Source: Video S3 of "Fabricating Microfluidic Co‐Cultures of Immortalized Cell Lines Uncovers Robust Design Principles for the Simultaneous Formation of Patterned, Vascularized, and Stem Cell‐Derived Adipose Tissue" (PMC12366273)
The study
The authors co-culture two hTERT-immortalized human cell lines, GFP-expressing aortic endothelial cells (GFP-hAECs) and unlabelled adipose-derived mesenchymal stem cells (hAD-MSCs), in 2D wells and in fibrin hydrogel inside microfluidic devices, and vary seeding ratio and culture medium.

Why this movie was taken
It follows one 3D culture seeded at 1:1 (13 million total cells per mL of fibrin gel) in complete vascular cell medium. Left: GFP fluorescence, endothelial cells only; the stem cells are not visible. Right: the same images overlaid with automated segmentation and skeletonization (AngioTool). The colours are not defined in the paper; by the software's usual convention red lines are skeletons, blue dots are junctions and thin pale lines are outlines. The overlay is software output, not a stain. The gel compartment is bordered by pillars and media channels, not labelled in the frames. In-incubator fluorescence microscope, 10X objective; each panel is 1.33 x 1.33 mm. Frames are 300 min apart, described as a 7-day culture; 28 frames span about 135 h. No clock or scale bar is visible.

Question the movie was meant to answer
How do the shape and arrangement of the endothelial cells in the gel change over time, if at all, and what does the segmentation detect?

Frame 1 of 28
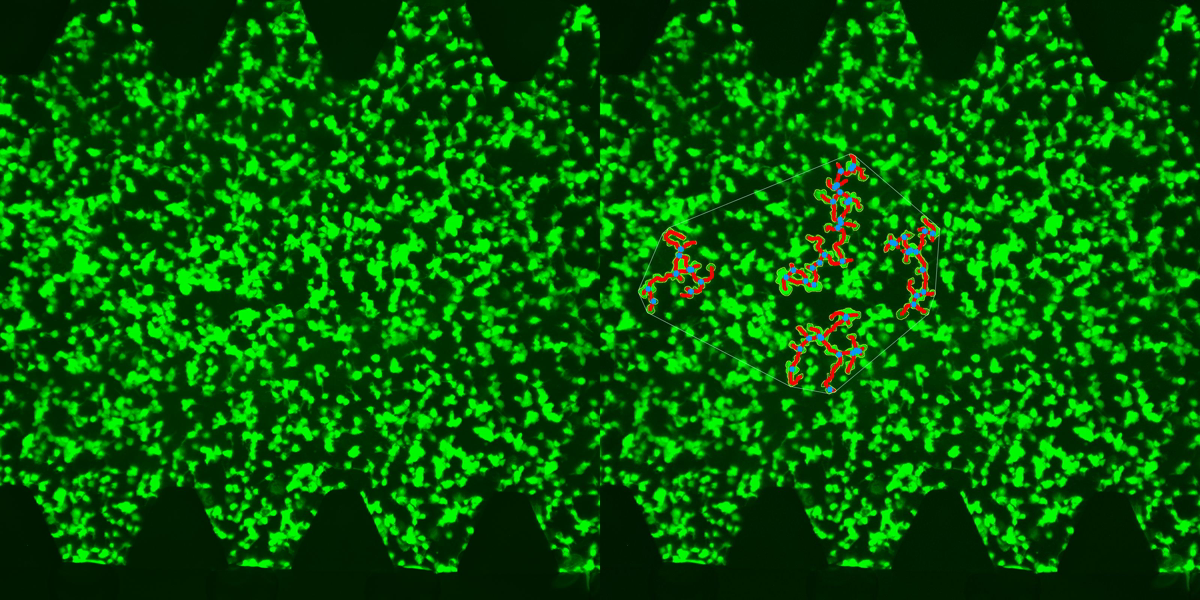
Endothelial cells expressing GFP have been suspended in fibrin with an equal number of unlabelled adipose stem cells, and at this first time point they have not yet built a vascular network. Most are still rounded, lying singly or in small irregular clumps throughout the gel and into the gaps between the pillars. A few already extend fine processes into the matrix, so they are alive and beginning to grip the fibrin, probably through integrins.

The dark spaces between them are not empty: they hold fibrin and presumably the stem cells. In other fibrin co-cultures, endothelial cells elongate, pull on and degrade the matrix, join through VE-cadherin junctions and may hollow out lumens, while mesenchymal cells supply growth factors, remodel matrix and can take on pericyte-like roles. The movie tests whether this pairing, at this density and in this medium, self-organizes; GFP alone cannot show what the stem cells do or prove a lumen.

AngioTool already traces four separate branched pieces, but the cells beneath them look like neighbouring rounded clumps. Dense seeding probably makes them touch by chance, or overlap at different depths, so these "junctions" are best read as a baseline of crowding rather than vessel branches.

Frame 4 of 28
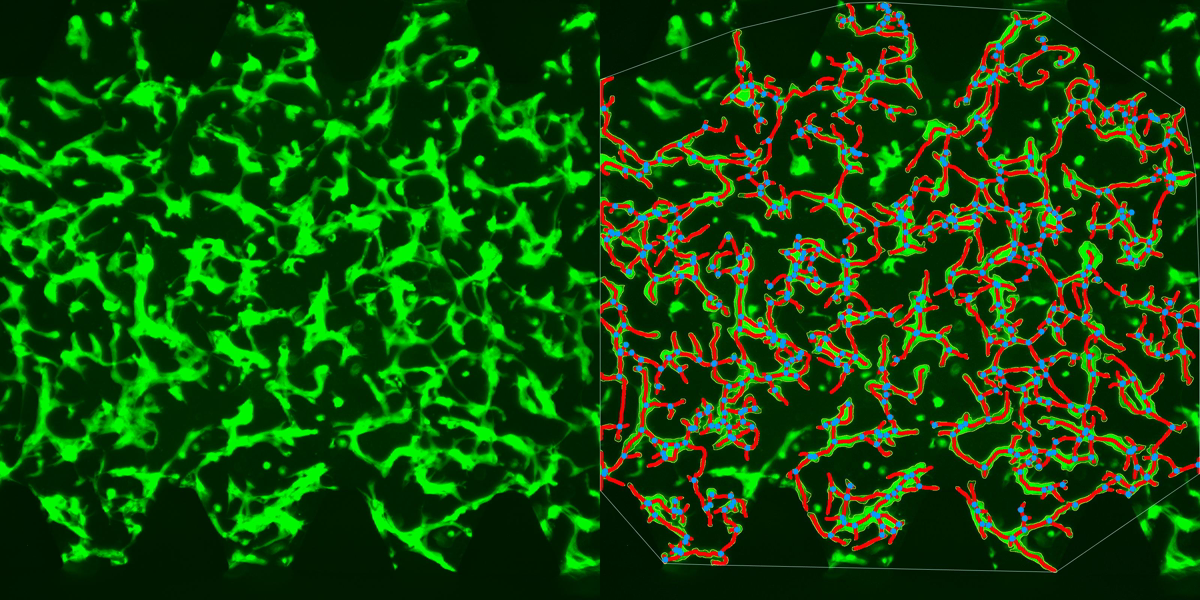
Within about 15 h the endothelial cells have gone from scattered and rounded to a coarse, partly connected plexus, assembling from dispersed cells as in vasculogenesis rather than sprouting from a parent vessel. They elongate and extend processes in the first 5 h, link into short, crowded strands by 10 h, then merge into fewer, thicker multicellular cords around widening gaps.

The cells are probably pulling on fibrin, following strained fibers and one another, and holding contacts through VE-cadherin. Stem-cell growth factors may help, but this movie has no endothelial-only control. Thin bridges still join some cords while others end blindly, and the many isolated round cells of the start have been cut to a minority, either recruited or lost. Endothelial cover falls by only about a tenth, and by the same proportion in the gaps between the pillars as in the middle of the gel. The cells there are condensing into strands too, so nothing yet points to a selective loss near the channels.

AngioTool's skeleton now spans most of the field and largely follows real cords, unlike at the start, though junctions crowded over broad clumps probably overcount branches. Solid GFP signal cannot show whether the cords are hollow.

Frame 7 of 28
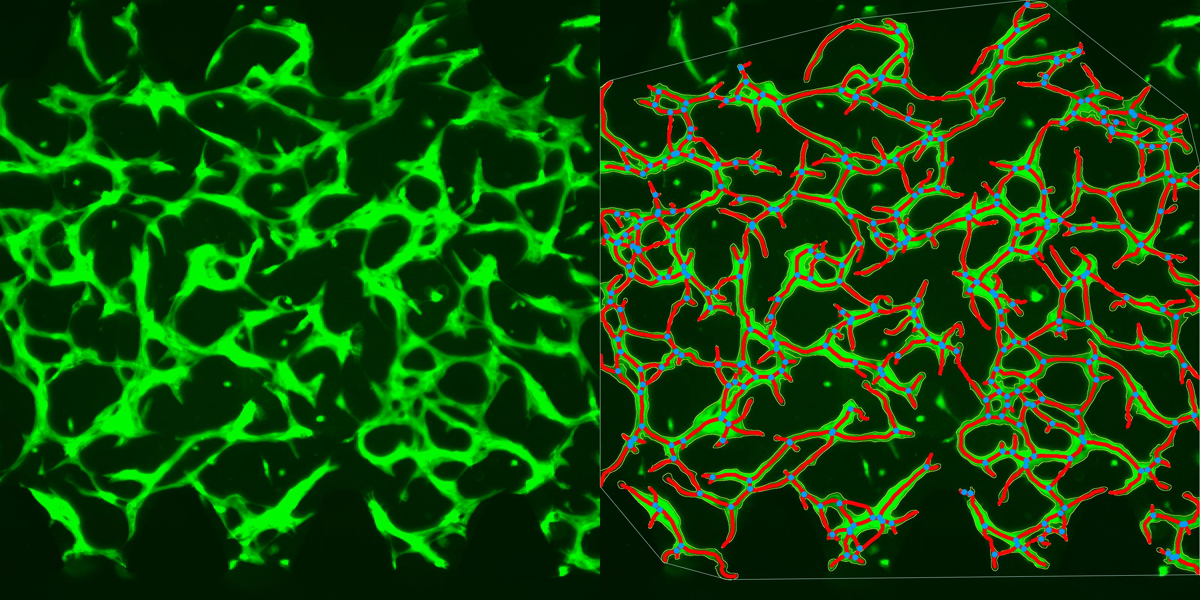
Between about 15 and 30 h the endothelial cells turn a patchwork of separate pieces into essentially one network. The largest connected piece holds about a half or less of the labelled area at 15 h and roughly nine-tenths by 30 h, although the thinnest links drop out if only the brightest signal is counted. At the same time they remodel the crowded plexus into a simpler mesh of smoother, broader cords around larger gaps. Stubby clumps and small cells disappear from the gaps, probably through merging into neighbouring cords, though some may have died. Near the centre, one clump fuses with a neighbouring cord and closes a large loop, while a ring-shaped cluster sends out a thin process to the next group.

Straight, tapered cords and concave gap edges suggest that actomyosin tension, carried through cell junctions and fibrin, is drawing cells into line. The stem cells may pull too, but they are unseen. Some blind ends remain, and links that look continuous here could still pass one another at different depths.

AngioTool marks about a third fewer junctions while its total traced length falls only slightly, so fewer branches here mean consolidation rather than vessel loss. The dark loops are spaces between cords, not evidence of lumens.

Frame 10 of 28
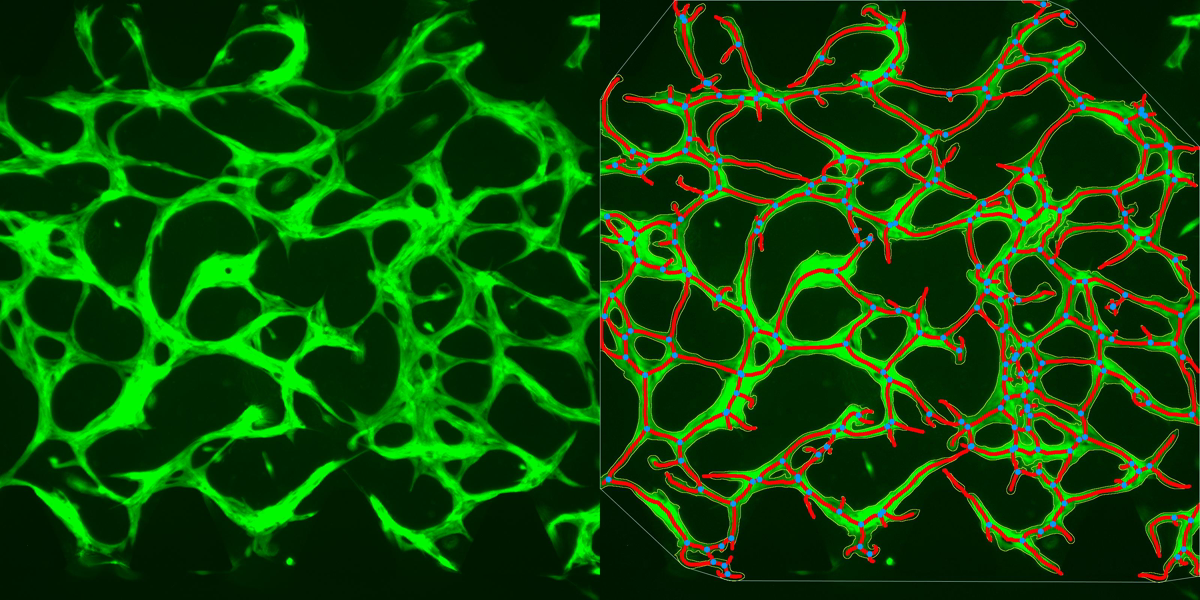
Between about 30 and 45 h, the endothelial cells both close small holes and bridge larger gaps, joining cords that had ended separately. Near the centre, a fine process spans from the dense band of cords to a star-shaped group by about 35 h and then thickens, as if cells move along the new link. The ring-shaped cluster steadily fills its hole to a pinpoint, probably as its cells spread and pull inward. Its link to the next group holds without a break and broadens at its base, while a curled process growing from that junction, which touches nothing, shortens and is absorbed. Contacts that carry tension seem to be kept and free tips withdrawn, presumably as junctions stabilize the former.

By the end of the interval the cords show fine streaks, most clearly in the dense band, consistent with spindle-shaped cells lying side by side. The streaks appear in a single step together with a dimmer image and a small shift of the field, probably a pause and refocus, so they may have been present before and do not date the alignment. A few blind ends persist, some with fan-shaped tips that look like spreading lamellipodia.

AngioTool loses spurs and junctions as clumps smooth out and traces the new bridges, but its crowded junctions in the streaked band probably reflect overlapping cells rather than true branching.

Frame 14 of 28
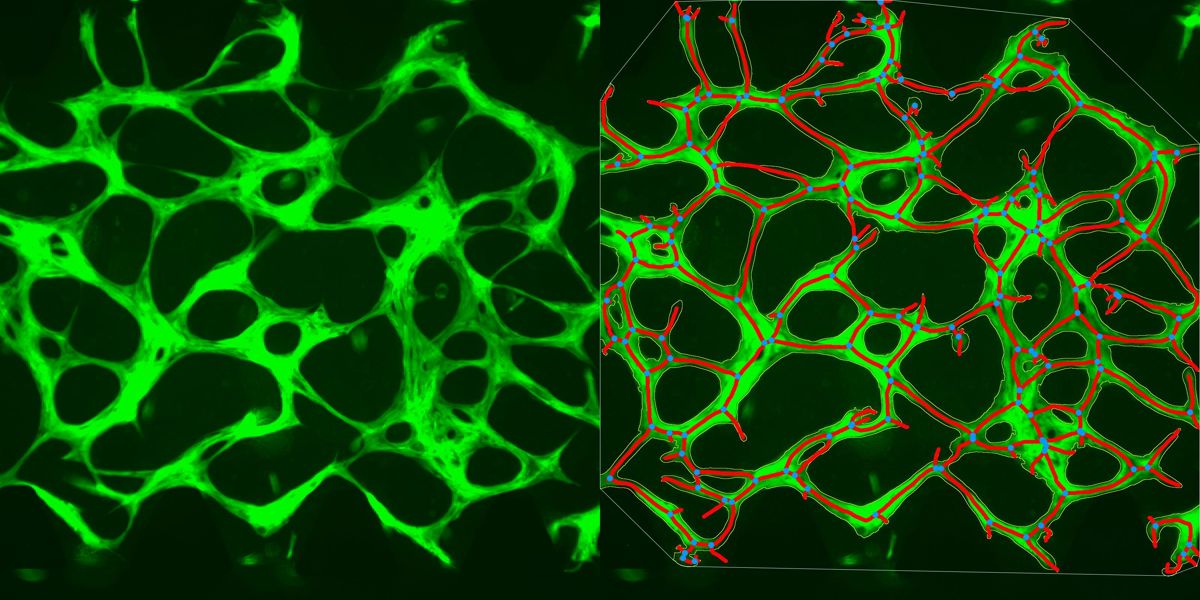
Between about 45 and 65 h, the endothelial network keeps its overall layout while its cells consolidate it. The pinhole in the ring-shaped cluster is gone by about 50 h, though a pause in recording seems to fall just after 45 h, so that closure may have taken longer than the label implies. The angular loop beside it loses about two-fifths of its area and becomes rounder as its walls thicken, and several smaller holes in the dense nodes shrink faster still. This suggests contractile tension shared around each rim and cells gathering at the nodes. The long arc bordering the large gap to its left thins over the same period, so cells are probably stretching or moving along it toward thicker regions.

Tentative bridges are also reinforced: two cords near the lower pillars meet and stay joined, and the thin strand running from the central loop to the dense band persists. Meanwhile an unattached spur from the cord above retracts, consistent with anchored contacts being kept and unanchored ones withdrawn. The blurred process from the former ring lengthens toward that cord, but lies at another depth, so contact is unproven.

AngioTool leaves it as a blind end and draws fewer junctions overall, mainly reflecting smoother, merged cords.

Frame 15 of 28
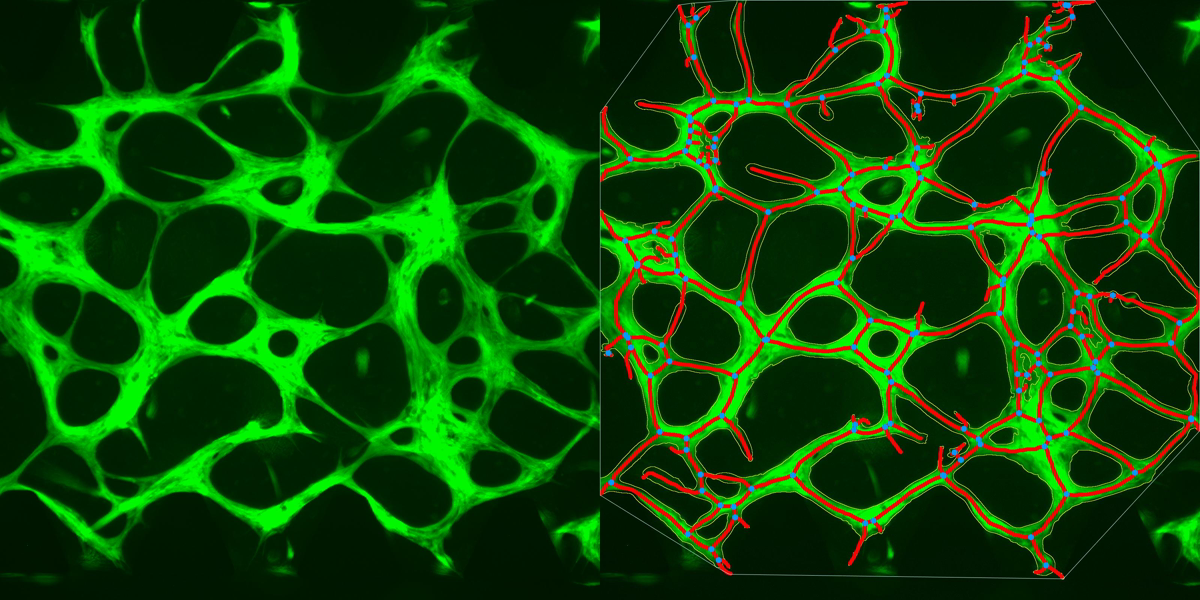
Between the frames labelled about 65 and 70 h, the endothelial cells turn a tentative contact near the centre into a bridge while an older one fails, but they almost certainly had much longer than 5 h to do it. In a 30-minute recording of this culture (Video S2) nearly all the change comes in one step, with a slight field shift, as after a break. At the pace just before, it would have needed about 14 h, and longer at the slower pace that follows. This is not a burst of remodelling, and labels from here on probably understate culture age.

The former ring-shaped cluster is now joined to the cord above by two strands enclosing a small triangular gap. The blurred process that was a blind end is clearer, and AngioTool traces it through, which strengthens the case for contact. The link from the central loop to the dense band also thickens, probably as more cells move along it. In the upper left, by contrast, a fine strand that had spanned its gap no longer reaches the opposite cord, presumably because its attachment failed or it thinned too far to see.

The small central ring and the dense node's pinhole shrink further, and the tall loop in the streaked band changes from heart-shaped to a smooth oval, consistent with rim tension and cell spreading. AngioTool's extra junctions in broad, streaked regions probably reflect cell texture rather than new branches.

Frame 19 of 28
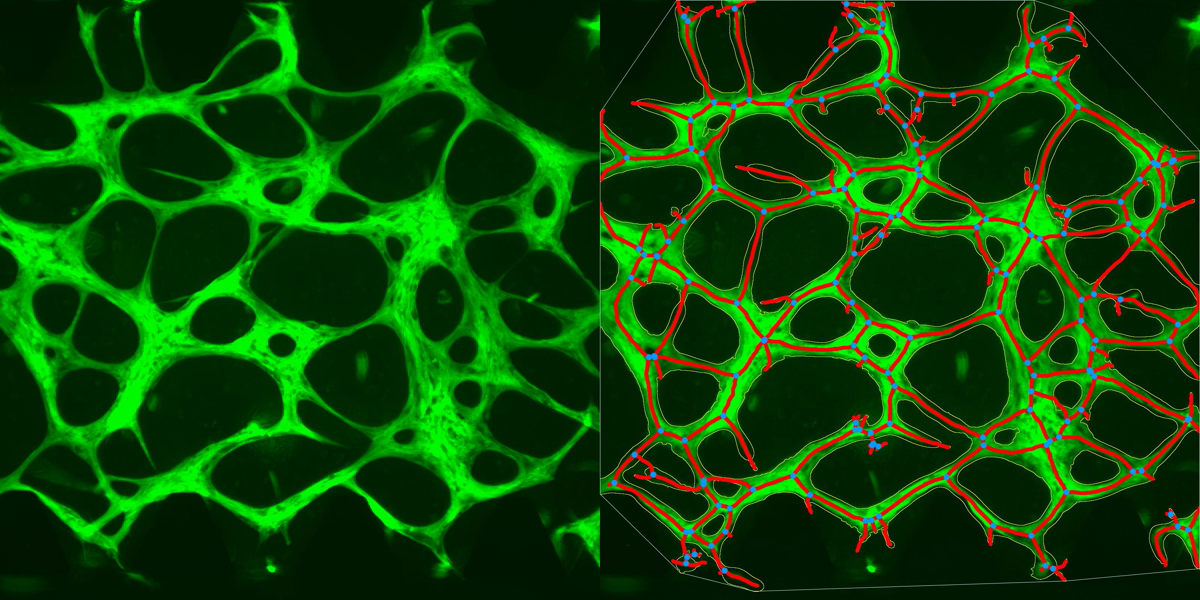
Between about 70 and 90 h the endothelial network moves from building connections to maintaining them: its cords and large loops stay in place while change is confined to small gaps and free tips. Pinholes in the left-hand dense node and in the lower streaked band fill in, and the small central ring narrows slightly, again consistent with spreading cells and inward tension. The little spur on that ring withdraws, yet a blind process below it lengthens and a new one grows from the central loop, so cells still probe the matrix. At the upper right, a frayed tip between pillars reorganizes into a narrow cord beside a small loop.

The broad cords become mottled with dark, slit-like spots. These could be unlabelled stem cells, spaces between thinning endothelial cells or early cavities; GFP cannot distinguish them.

AngioTool intermittently includes an existing cluster beside the lower-right pillar, so its shifting outer boundary does not mean network growth.

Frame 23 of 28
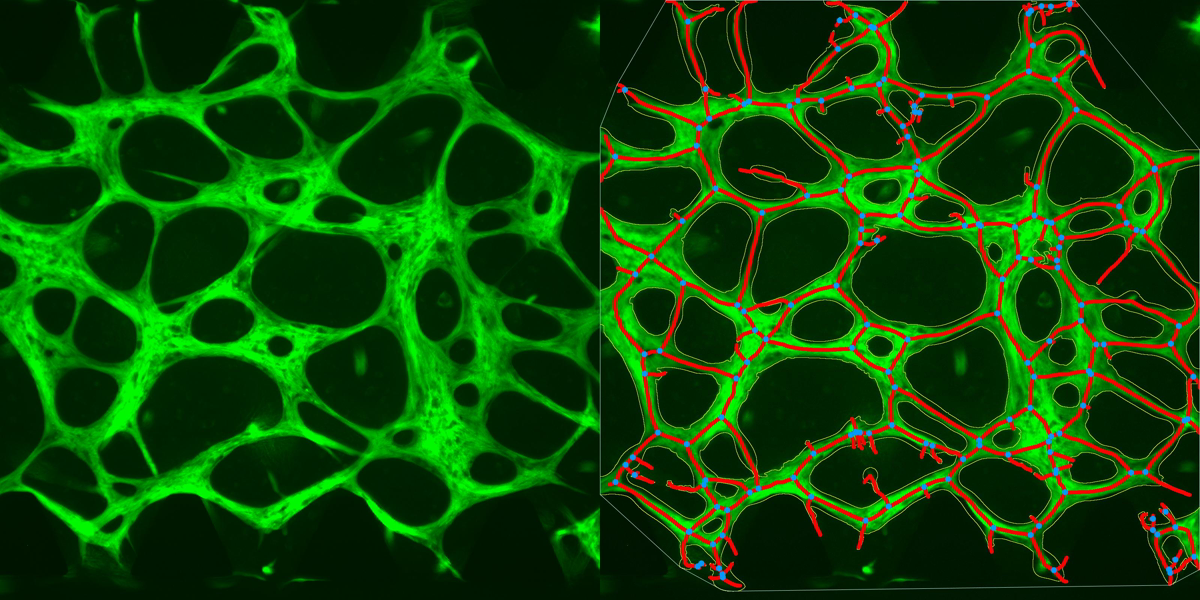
Between about 90 and 110 h the endothelial cells complete bridges begun earlier while the main cords hold their layout, so the network is still gaining loops late in maintenance. On the left, a descending process reaches the cord beneath it by about 100 h. The blind process below the small central ring crosses its gap slightly later and is traced into the lower cord by about 105 h. The new spur from the central loop lands on the neighbouring node, enclosing a narrow slit between them. The earlier probing was therefore productive; tips probably crawl along strained fibrin and stabilize once they form junctions, though overlap at different depths remains possible.

The broad nodes look less solid and more finely streaked, with dark slits and a new dark spot above the tall oval loop. The labelled area grows a few percent while its typical brightness falls, so cells are probably spreading thinner or rearranging there, but lumens remain unproven.

A fine strand at the right stays barely visible while AngioTool loses part of it, so that break reflects detection threshold, not clear regression.

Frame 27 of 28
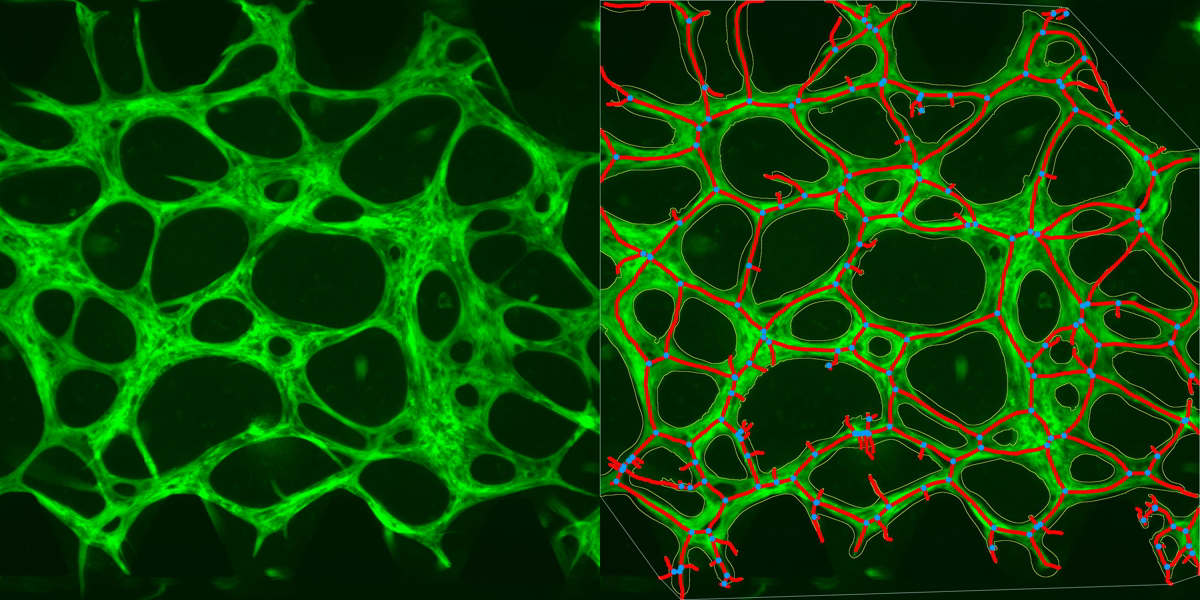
Between about 110 and 130 h the endothelial cells maintain a nearly settled network. The large loops barely move while cells rearrange within the cords. The broad nodes and the cord below the small central ring separate into finer streaks with more dark slits, so cells are probably elongating and spreading thinner, perhaps around unseen stem cells or early cavities. The labelled area grows by about 5% while its typical brightness falls by about 10% and total GFP by rather less. Thinning therefore probably explains part of the dimming, with bleaching or lower expression adding to it.

Editing continues at the edges of gaps. The long-standing blind process in the upper-left gap shortens, consistent with withdrawal of an unanchored tip. The spur from the central loop stays attached, and the slit between it and the neighbouring node keeps its size or shrinks slightly, so this bridge looks stable rather than strained apart. The small loop near the right border narrows, and AngioTool no longer traces it as a loop.

AngioTool again traces the faint strand at the right, supporting the earlier view that its break was a detection limit. Fewer junctions in the streaked band again reflect less overcounting, not vessel loss.

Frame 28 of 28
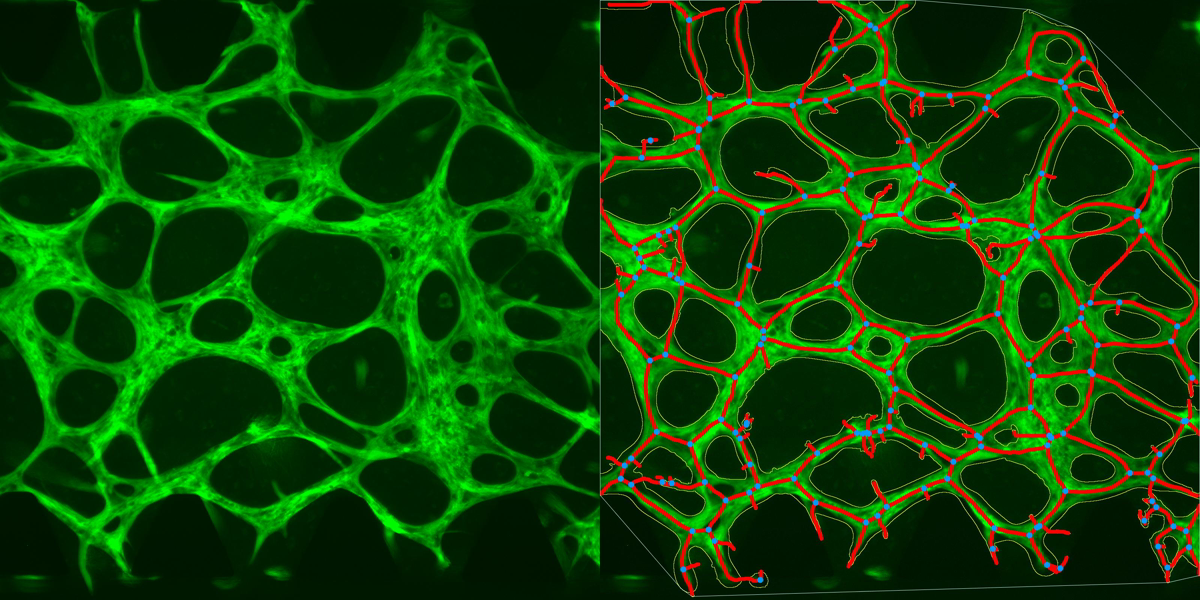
Over the last 5 h, to about 135 h, the endothelial cells hold their network essentially unchanged. The large loops, small central ring and tall oval loop keep their size and shape, and the blind process in the upper-left gap neither grows nor withdraws. Tension and adhesion are probably near balance, although the fine streaks within the broad cords still shift slightly, so cells may be moving inside a stable framework.

AngioTool changes more than the cells do. It breaks its skeleton through intact cords at the upper left and around a small loop near the centre, adds junctions in the left-hand node and reconnects cords at the lower left. Single-frame branch counts therefore carry detection noise.

Overall, the movie shows dispersed endothelial cells assembling rapidly into a crowded plexus, consolidating it, then editing and maintaining a largely connected mesh. The dark slits persist, but lumens, perfusion and the stem cells' contribution remain untested here.

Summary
Endothelial cells dispersed in fibrin build a network from within the gel, as in vasculogenesis, by elongating, adhering and probably pulling on the matrix and one another. At 0 h they are mostly rounded, alone or in chance clumps. By about 15 h they form a coarse plexus of separate pieces, and by 30 h most of these have joined into one network of longer cords around wider gaps. Between about 30 and 70 h, the cells bridge some gaps, fill pinholes and thicken nodes, while weak links thin or withdraw. The gaps become rounder, consistent with actomyosin tension balanced by adhesion. From 70 to 110 h the large loops hold while probing tips complete a few bridges. By 135 h the layout is nearly stable, although cells within the cords still rearrange and look more finely streaked. Recording seems to have paused near 41, 45 and 67 h, the last time probably for half a day or more, so the times are nominal and later ones probably too early. Brightfield of the same culture (Video S2) shows elongated non-fluorescent cells inside the dark loops, presumably the stem cells. They may supply growth factors, matrix remodelling or mural support, but their role is untested here.

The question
The movie clearly answers how the endothelial cells change shape and arrangement: rounded, scattered cells (frame 1) become a branched plexus (frame 4), then a single connected mesh (frame 7) that smooths and thickens (frame 15) and persists with local editing (frames 23–28). It only partly validates the segmentation. AngioTool follows most real cords from frame 4, and its junctions fall by about two-thirds to frame 15 as cords merge, then level off. But at frame 1 it traces chance clumps, and later it adds junctions in streaked nodes or breaks intact cords (frame 28). It detects the GFP-positive pattern, not lumens or perfusion. With one condition and no endothelial-only control, the movie cannot show whether stem cells, ratio or medium caused the network. In a similar fibrin chip, endothelial cells alone formed aggregates but no interconnected network, unlike those with adipose stromal cells (PMC8861308).

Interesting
1. Dark slits within broad cords increase from about 70–90 h while the labelled area grows by roughly 15% and dims. They could be lumens, unlabelled stem cells or spaces between thinning cells. The pattern is clear, its meaning uncertain; lumens were found by day 6 in the similar chip (PMC8861308). Confocal sections with CD31, a stem-cell label and dextran perfusion would separate these.

2. Most loops smaller than about 2,500 µm² at 45 h close by about 90 h, while the larger ones that can be followed persist, several of them shrinking. This suggests that hole size and rim tension decide closure. I am moderately confident of the trend, though some small loops remain and new ones form. Tracking every loop, with blebbistatin or local laser cuts, would test it; fibrin degradation should be tested separately.

3. Endothelial cover in the gaps between pillars ends about a fifth to a quarter lower than it began, while the middle of the gel nearly recovers. The early fall is similar in both, so much of it is probably condensation into cords; the lower gaps lose most only after 45 h. Inward migration, compaction or death near the media interface could explain the difference. Beads in the fibrin, single-cell tracking and a death dye would distinguish them. This matters because perfusion needs cords that open to the channels.

